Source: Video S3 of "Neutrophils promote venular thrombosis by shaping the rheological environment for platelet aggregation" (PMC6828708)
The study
The authors use in vivo microscopy of the cremaster muscle of anaesthetised mice, microfluidic channels and computer modelling to study how clots form in small vessels of inflamed tissue, and whether white blood cells and blood flow play a part.

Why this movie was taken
It shows the inflamed condition; a separate movie shows unstimulated tissue. A wild-type male C57BL/6J mouse received LPS injected into the scrotum, about 6 h before imaging in the paper's protocol. FITC-dextran was injected into the blood and excited with 488 nm light to cause a photochemical injury that provokes clotting; the whole field, with all vessel types, was lit. Platelets carry a DyLight 649-labelled anti-GPIbβ antibody and appear white on dark. Neutrophils are not listed as labelled here. Single greyscale panel; printed labels mark a venule and a capillary. The printed clock, read as h:min:s, runs from 00:00:01 to 00:06:53. No scale bar is visible in the frames supplied.

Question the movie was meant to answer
Where and when do platelets stick and gather in the labelled vessels during injury of inflamed tissue, and how does this change over time?

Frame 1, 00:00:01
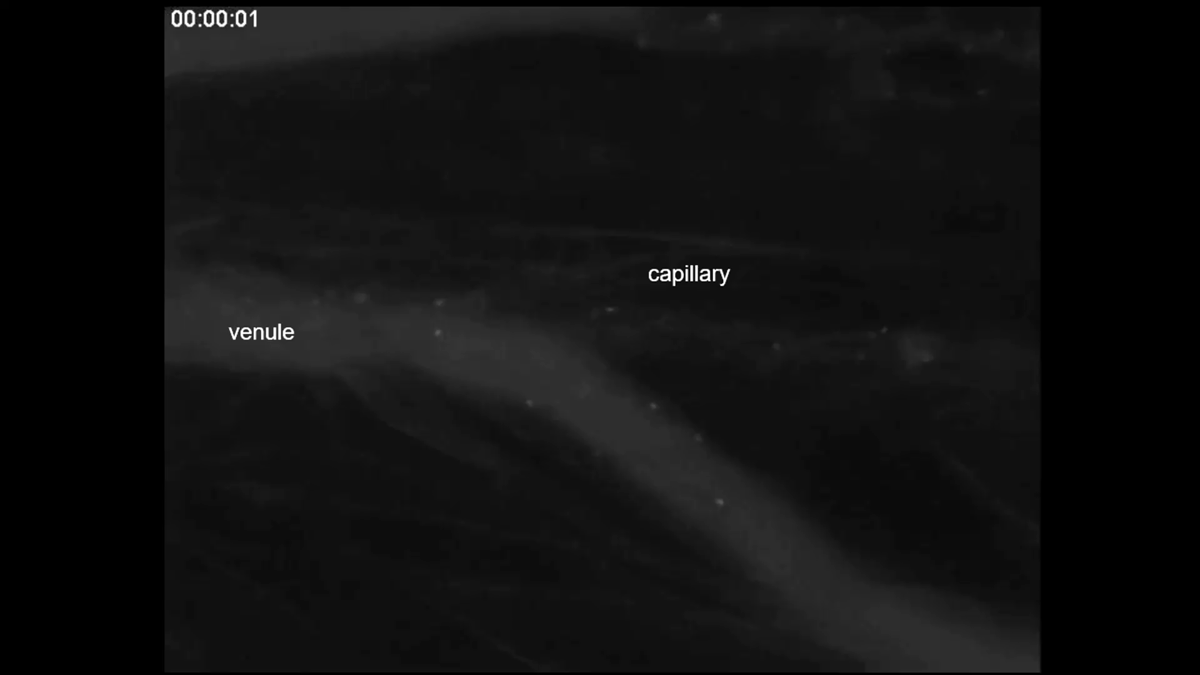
This is the microcirculation of living cremaster muscle, in which capillaries run between the muscle fibres and drain into venules. Healthy endothelium keeps platelets from sticking by releasing nitric oxide and prostacyclin and by shielding the matrix beneath it. In other work, LPS shifts this balance within hours: endothelial cells display adhesion molecules such as P-selectin and ICAM-1, von Willebrand factor is released, and neutrophils roll and adhere, mainly in venules. Light-excited FITC-dextran will add reactive oxygen species that injure endothelium in every lit vessel, so the experiment asks whether platelets then gather in the venule, the capillaries or both.

For now the venule is open and carrying blood, with no platelet aggregate in it. Its lumen glows evenly, probably because fast-moving platelets blur together during the exposure, with perhaps some unbound antibody. A few sharp GPIbβ-positive points lie in the venule, several along its edges, and others dot the small vessels near the capillary label. They are probably single platelets or tiny clusters that are slow or attached, perhaps to inflamed endothelium or to unlabelled leukocytes; one frame cannot prove arrest. A larger patch in the small vessel beyond the label could be a few platelets already held there. This sparse scatter is the baseline at the start of the recording.

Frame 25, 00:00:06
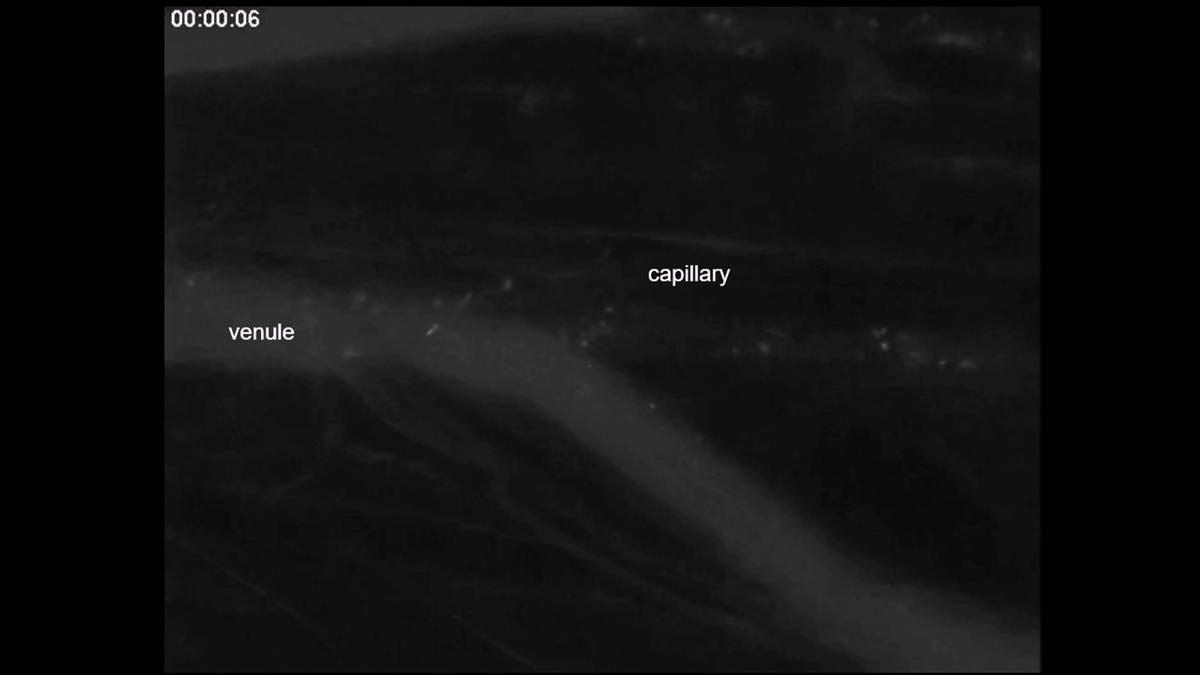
Platelets are already being held in the small vessels within seconds, while the venule stays open. Beyond the capillary label about twenty GPIbβ-positive points are now distinct, against about ten at the start. Most of that doubling came in the first two seconds, as the whole field sharpened, so many of these platelets were probably there from the beginning. Since then their number has stayed near twenty while they have brightened by about a quarter, which fits platelets joining small clusters, although focus was still improving slightly. Several points have held their place for about three seconds, so these are arrested cells rather than passing ones. More sit where a small vessel meets the venule, and the soft patch noted earlier is now a group of distinct points, which supports platelets being held there.

In the venule, a few platelets keep fixed positions along the wall, and one attached spot near the label has lengthened, probably as another platelet joined it or a tethered one stretched in the flow. Two points farther along disappeared, so binding there may be brief. Such rapid capture probably reflects GPIbα binding von Willebrand factor on LPS-primed, light-injured endothelium; slowed leukocytes narrowing the capillaries could also contribute, but are unlabelled here.

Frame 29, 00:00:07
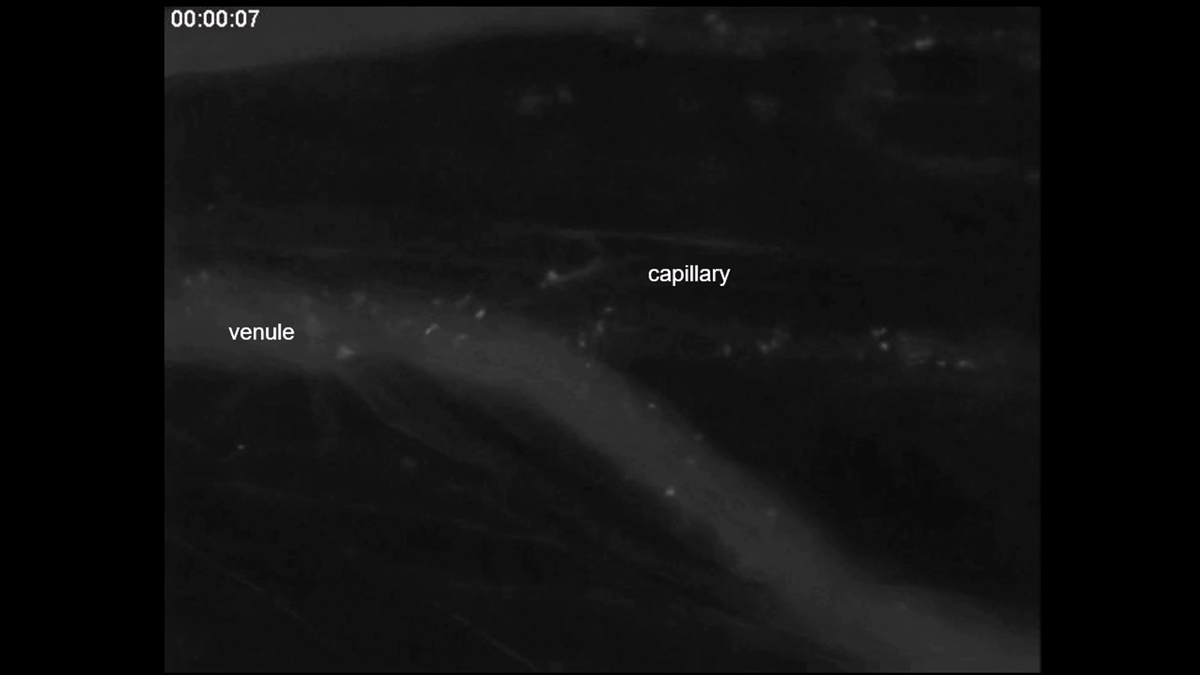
Platelet capture is starting to extend down the venule, although its lumen is still open and aggregate-free. Over about a second, the attached platelets along its capillary-side wall kept their places, while a new GPIbβ-positive spot appeared on the opposite wall and fainter ones within the vessel; one frame cannot tell whether these newcomers have stuck. The patch where fine branches join the venule has grown brighter, consistent with platelets being added at the junction. The platelet beside the venule near its bend has left its spot, and another appears closer to the wall, perhaps the same cell carried inward.

Next to the capillary label, a bright spot now trails a curved streak along a fine vessel, probably platelets moving through it and slowing at a narrow point. The capillary clusters persist and a few more points appear among them while the muscle around them stays equally sharp, so focus alone does not explain this small increase. Fine vessels across the venule have faded for the moment, perhaps as labelled plasma and platelets pass through them unevenly. Early adhesion therefore looks scattered and partly reversible, probably GPIbα–von Willebrand factor tethering before firmer integrin binding.

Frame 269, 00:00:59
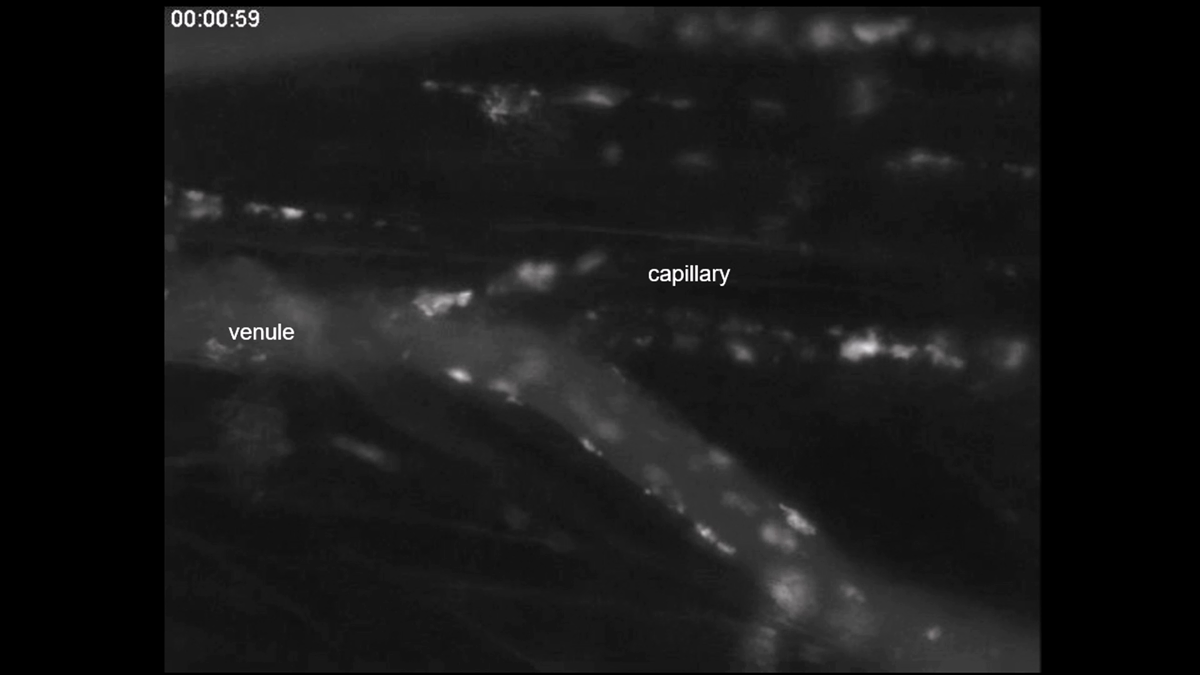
Scattered adhesion has given way to aggregation, and the aggregates are already being moved by flow. For roughly the first twenty seconds, mostly small GPIbβ-positive points multiplied; after about 30 s, they grew and merged. Beyond the capillary label, separate points became a nearly continuous chain of clumps, and parallel capillaries elsewhere now hold beaded rows. Between about 36 and 41 s one small cluster slid along the labelled capillary, roughly one venule width toward the venule, and lodged there. By about 52 s the largest clump in the chain had begun creeping the same way, so blood was probably still being pushed through this capillary.

In the venule, aggregates line both walls, many drawn out along the vessel axis as if shaped by flow, while lumen remains between them. A larger mass appeared by 42 s near a small side vessel and persisted. In contrast, two bright clumps near the venule label slid away: one left the field along the wall by about 45 s, and the other moved more than a venule width the same way between about 36 and 46 s, blurring as it went. Some wall attachments therefore already yield, probably to drag. Growth probably reflects ADP and thromboxane release activating integrin αIIbβ3, which links platelets through fibrinogen; thrombin and unlabelled leukocytes may contribute.

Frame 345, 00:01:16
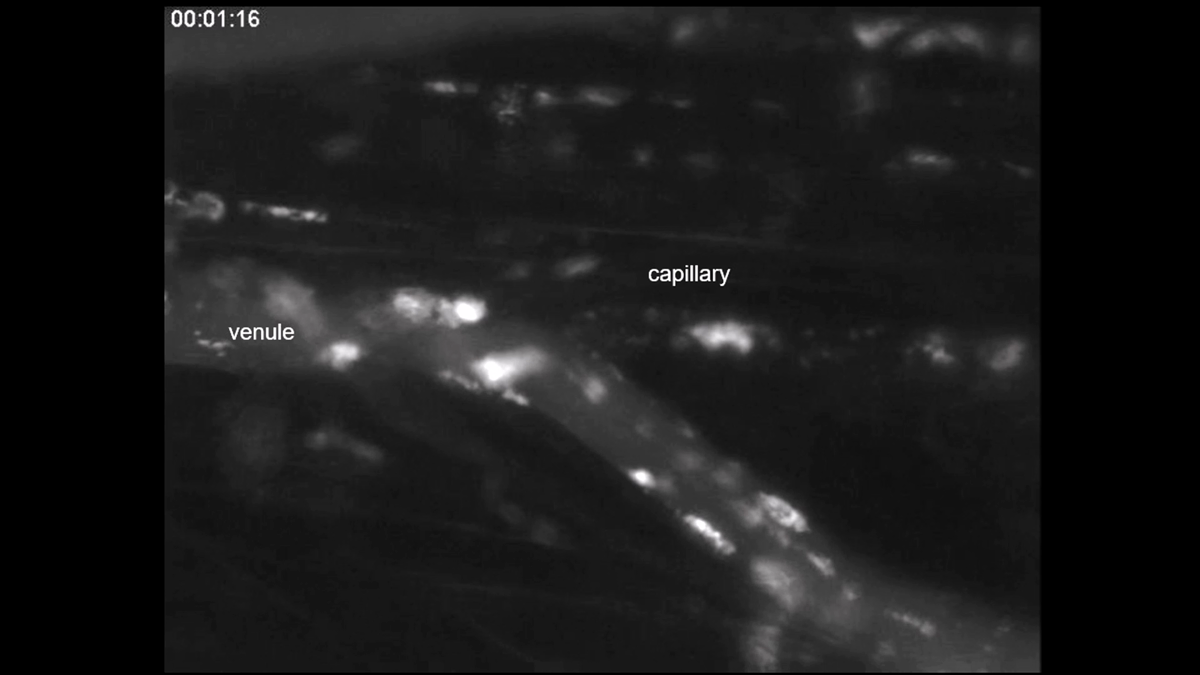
Platelet aggregates are travelling along the vessels and joining together. In the venule, rounded clumps that lay apart upstream of the bend at about 61 s drifted downstream, drew together by about 69 s, and by 71 s had merged into one large mass near the bend. That mass persisted, drifting slightly, so it was at least partly assembled from moving aggregates rather than grown in place. The lumen beside it remains partly open.

In the capillary beyond the label, the largest clump kept creeping toward the venule, then covered more than a venule width between about 64 and 71 s. It slowed where the small cluster had lodged earlier, probably merging with it, and left sparse points behind. Neighbouring clumps stayed put, so anchorage varies. In the branch joining the venule, a string of platelets drew down into two compact masses at the junction. Wall aggregates in the venule moved the same way, toward the venule label, probably downstream.

This looks like adhesive bonds breaking and reforming under flow while αIIbβ3 links and actomyosin contraction tighten the clumps. Some may ride on unlabelled neutrophils, but this signal cannot show that.

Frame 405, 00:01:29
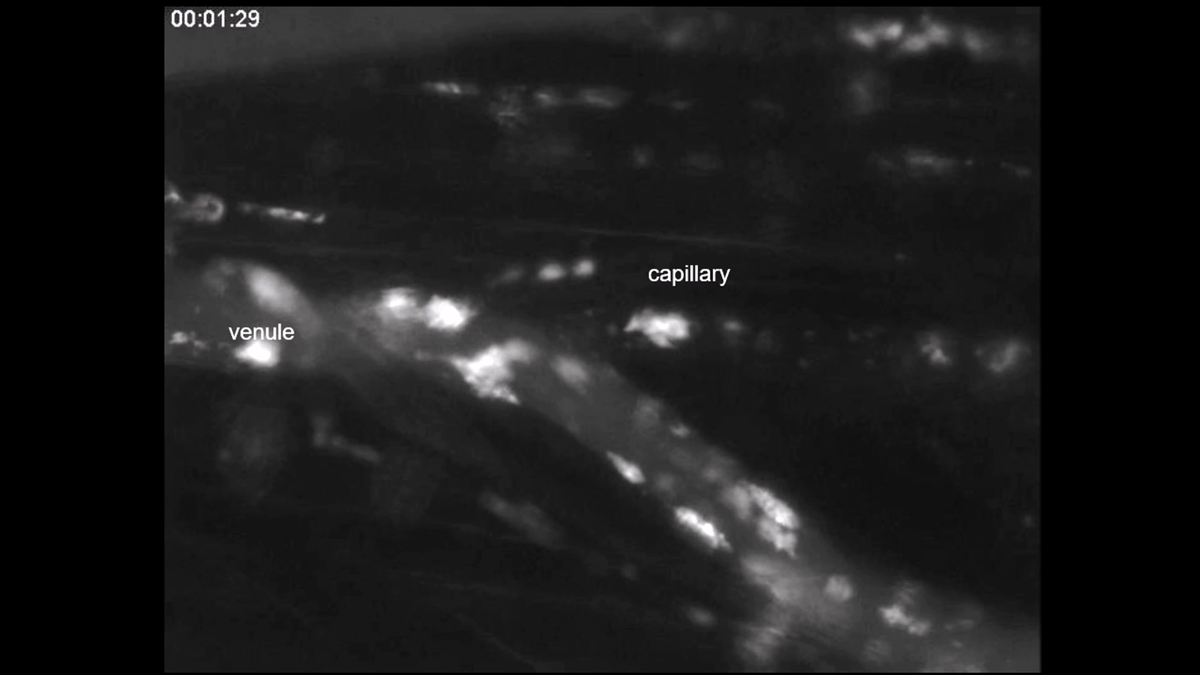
Aggregates are still sliding along the vessels, and stragglers are being gathered into fewer, denser masses. Along the distal venule's capillary-side wall, a loose string of platelets shortened and joined the clump ahead of it, forming a two-lobed mass. Farther back, another string balled up. At the bend, the big aggregate took in part of the wall string beside it, while a small piece separated, drifted on and was lost from view by 87 s.

Travel is toward the venule label throughout, which strengthens the case that this is downstream. Speeds differ: the clump on the venule's far wall moved almost a vessel width in 13 s, whereas the bend mass barely shifted. The capillary clump crept, then sped up after about 84 s, while those behind it stayed fixed. Local bond strength probably sets these speeds, with drag moving weakly held clumps and contraction drawing strings together. Slow rolling on unlabelled leukocytes is another possibility. The venule remains partly open.

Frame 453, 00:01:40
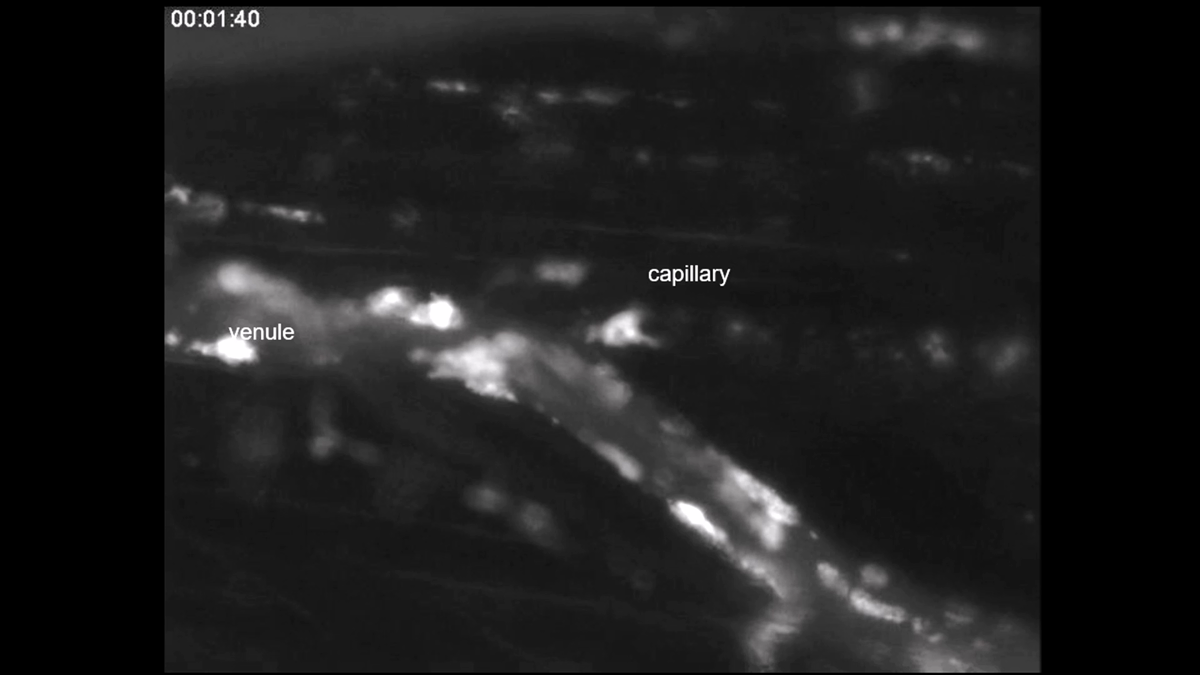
Flow is now deforming the aggregates as well as moving them, which suggests drag working against uneven anchorage. At the bend, the big mass has spread forward toward the venule label while its rear edge on the wall stayed almost fixed, so it is being stretched, fed from behind or both. The capillary clump crept steadily in the same direction, about half its own length, and by 100 s had narrowed and drawn out a trailing tail, probably a last wall attachment. The clumps behind it still have not moved.

Near the label, aggregates on both walls also slid downstream. Farther back, the two far-wall clumps barely shifted, while platelets beyond them now form a strand along the wall toward a joining branch; a small focus shift may have revealed part of this. Opposite, the capillary-side mass looks longer and more flattened against the wall. Platelets thus cover more of the venule wall, but a lumen remains between the two sides.

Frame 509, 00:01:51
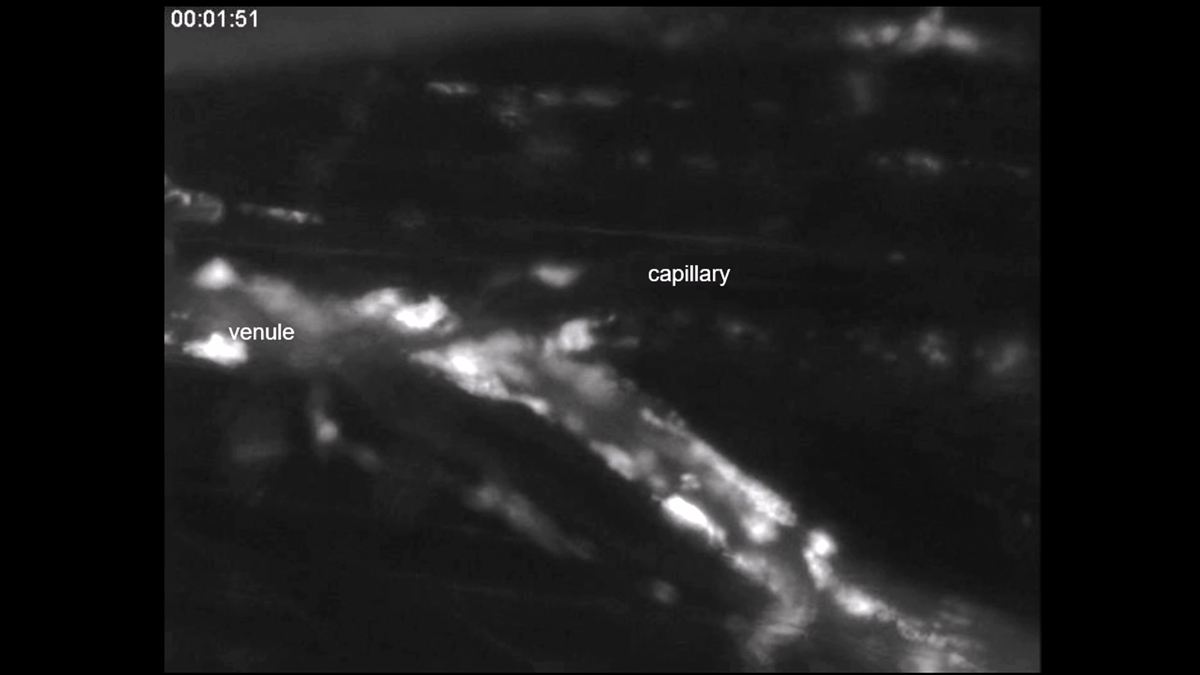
Drag is carrying the capillary clump to the venule while platelets thicken the venule's wall deposits. The clump slid fastest from about 104 to 107 s, then stalled at the venule's edge, perhaps caught at the capillary mouth. Its tail tip stayed nearly fixed while the body advanced, then partly followed, which supports a platelet tether that stretches before its bonds give way.

Near the venule label, wall clumps on both sides moved downstream. The bend mass behaves differently: its leading edge held while its trailing wall edge lengthened, so it is probably gaining platelets from upstream. On the capillary-side wall, the deposit now reaches farther forward as a continuous band, and upstream of it two loose clumps drew together into one compact mass.

A small ring-like cluster appeared in the lumen by 107 s and stayed put. Platelets may outline an unlabelled leukocyte there, although sharper focus may simply have revealed it. The lumen is narrower but still not visibly closed.

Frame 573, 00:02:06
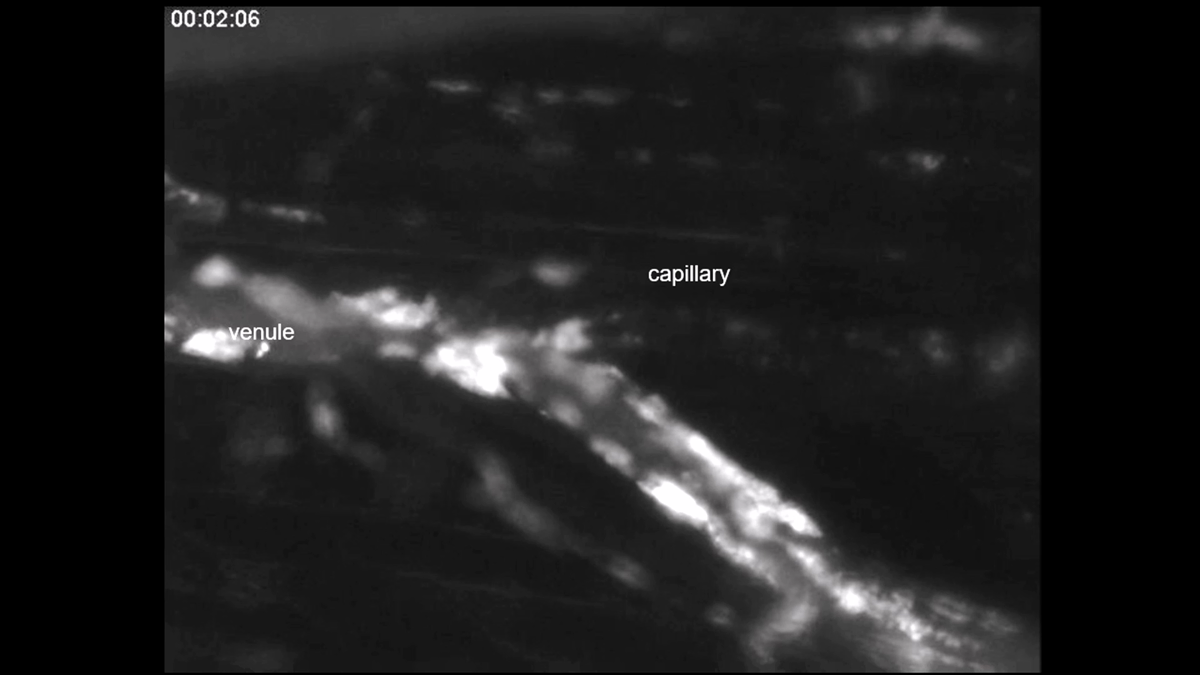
Contraction and drag are now packing the venule's loose deposits into denser bodies. At the bend, the trailing wall edge pulled forward into the main mass between about 111 and 120 s, leaving a compact body and barer wall behind. This suggests αIIbβ3-linked platelets contracting as rear attachments gave way, so the gain from upstream I inferred earlier left no lasting extension there. A small clump now lies just downstream and may have torn from the mass's leading tip.

Upstream, the two-lobed aggregate at the capillary-side wall split: its front lobe crossed the gap and joined the end of the deposit ahead by about 118 s, while the rest trailed behind. The far-wall clump slid slightly downstream with a band of platelets behind it.

The capillary clump stayed nearly stalled at the venule's edge, so its anchorage still resists drag. In the fine vessel across the venule, a branched, elongated platelet column has formed, and a separate clump crept up behind it until only a thin gap or bridge remained, so capillaries too can pack with platelets. The ring-like cluster lost definition as focus varied, weakening the leukocyte idea. A narrowed lumen remains.

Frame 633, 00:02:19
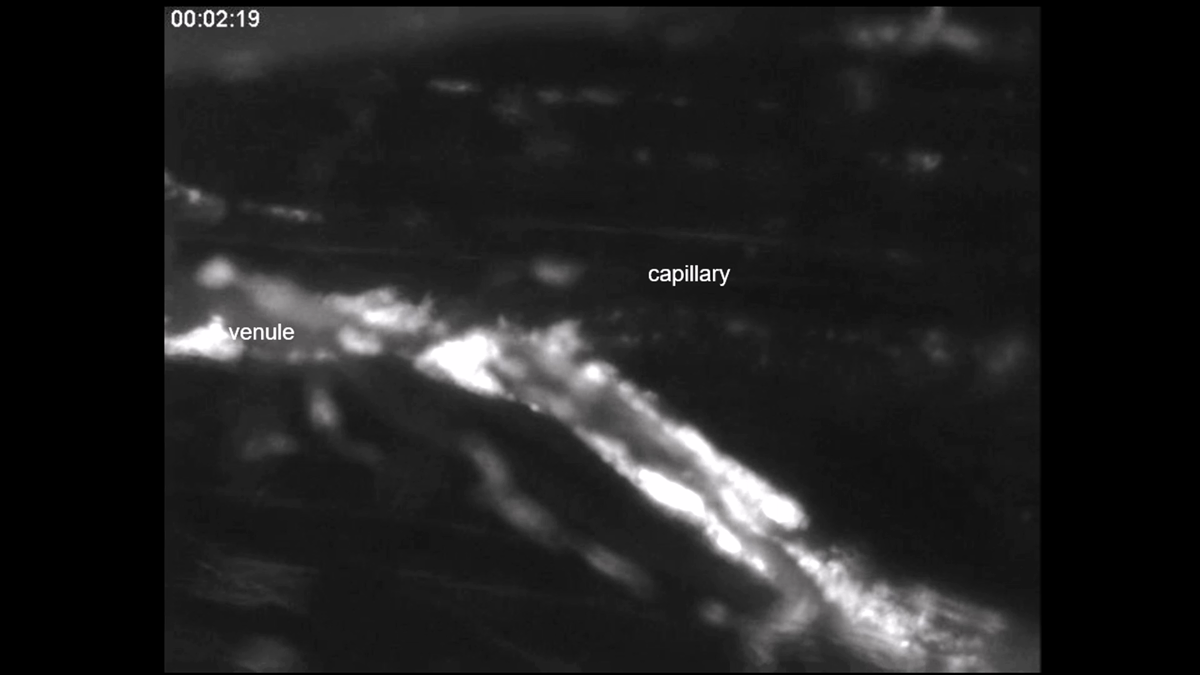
The venule's separate wall deposits are joining into continuous linings, so the distal segment now has a platelet layer along both walls. On the far wall, distinct clumps between the bend and the brightest aggregate lost their gaps by about 131–133 s and now form an unbroken band. New platelets probably filled the spaces while the clumps spread, although a small focus change may exaggerate the continuity. Opposite, the deposit's upstream end rounded into a dense lobe and pulled slightly forward, and a loose cluster in the lumen beside it condensed, as expected if αIIbβ3-linked platelets are contracting. Here only a narrow channel separates the two sides; nearer the bend a wider lumen remains.

The bend mass crept forward, and the small clump ahead of it moved farther downstream and looks larger, so drag still acts and the venule is probably still perfused. The capillary clump stayed at the venule's edge with a more ragged outline, while capillary clumps farther back held still. Growth is therefore strongest in the venule, but not confined to it: the fine vessel across the venule now holds a nearly continuous platelet column about two venule widths long.

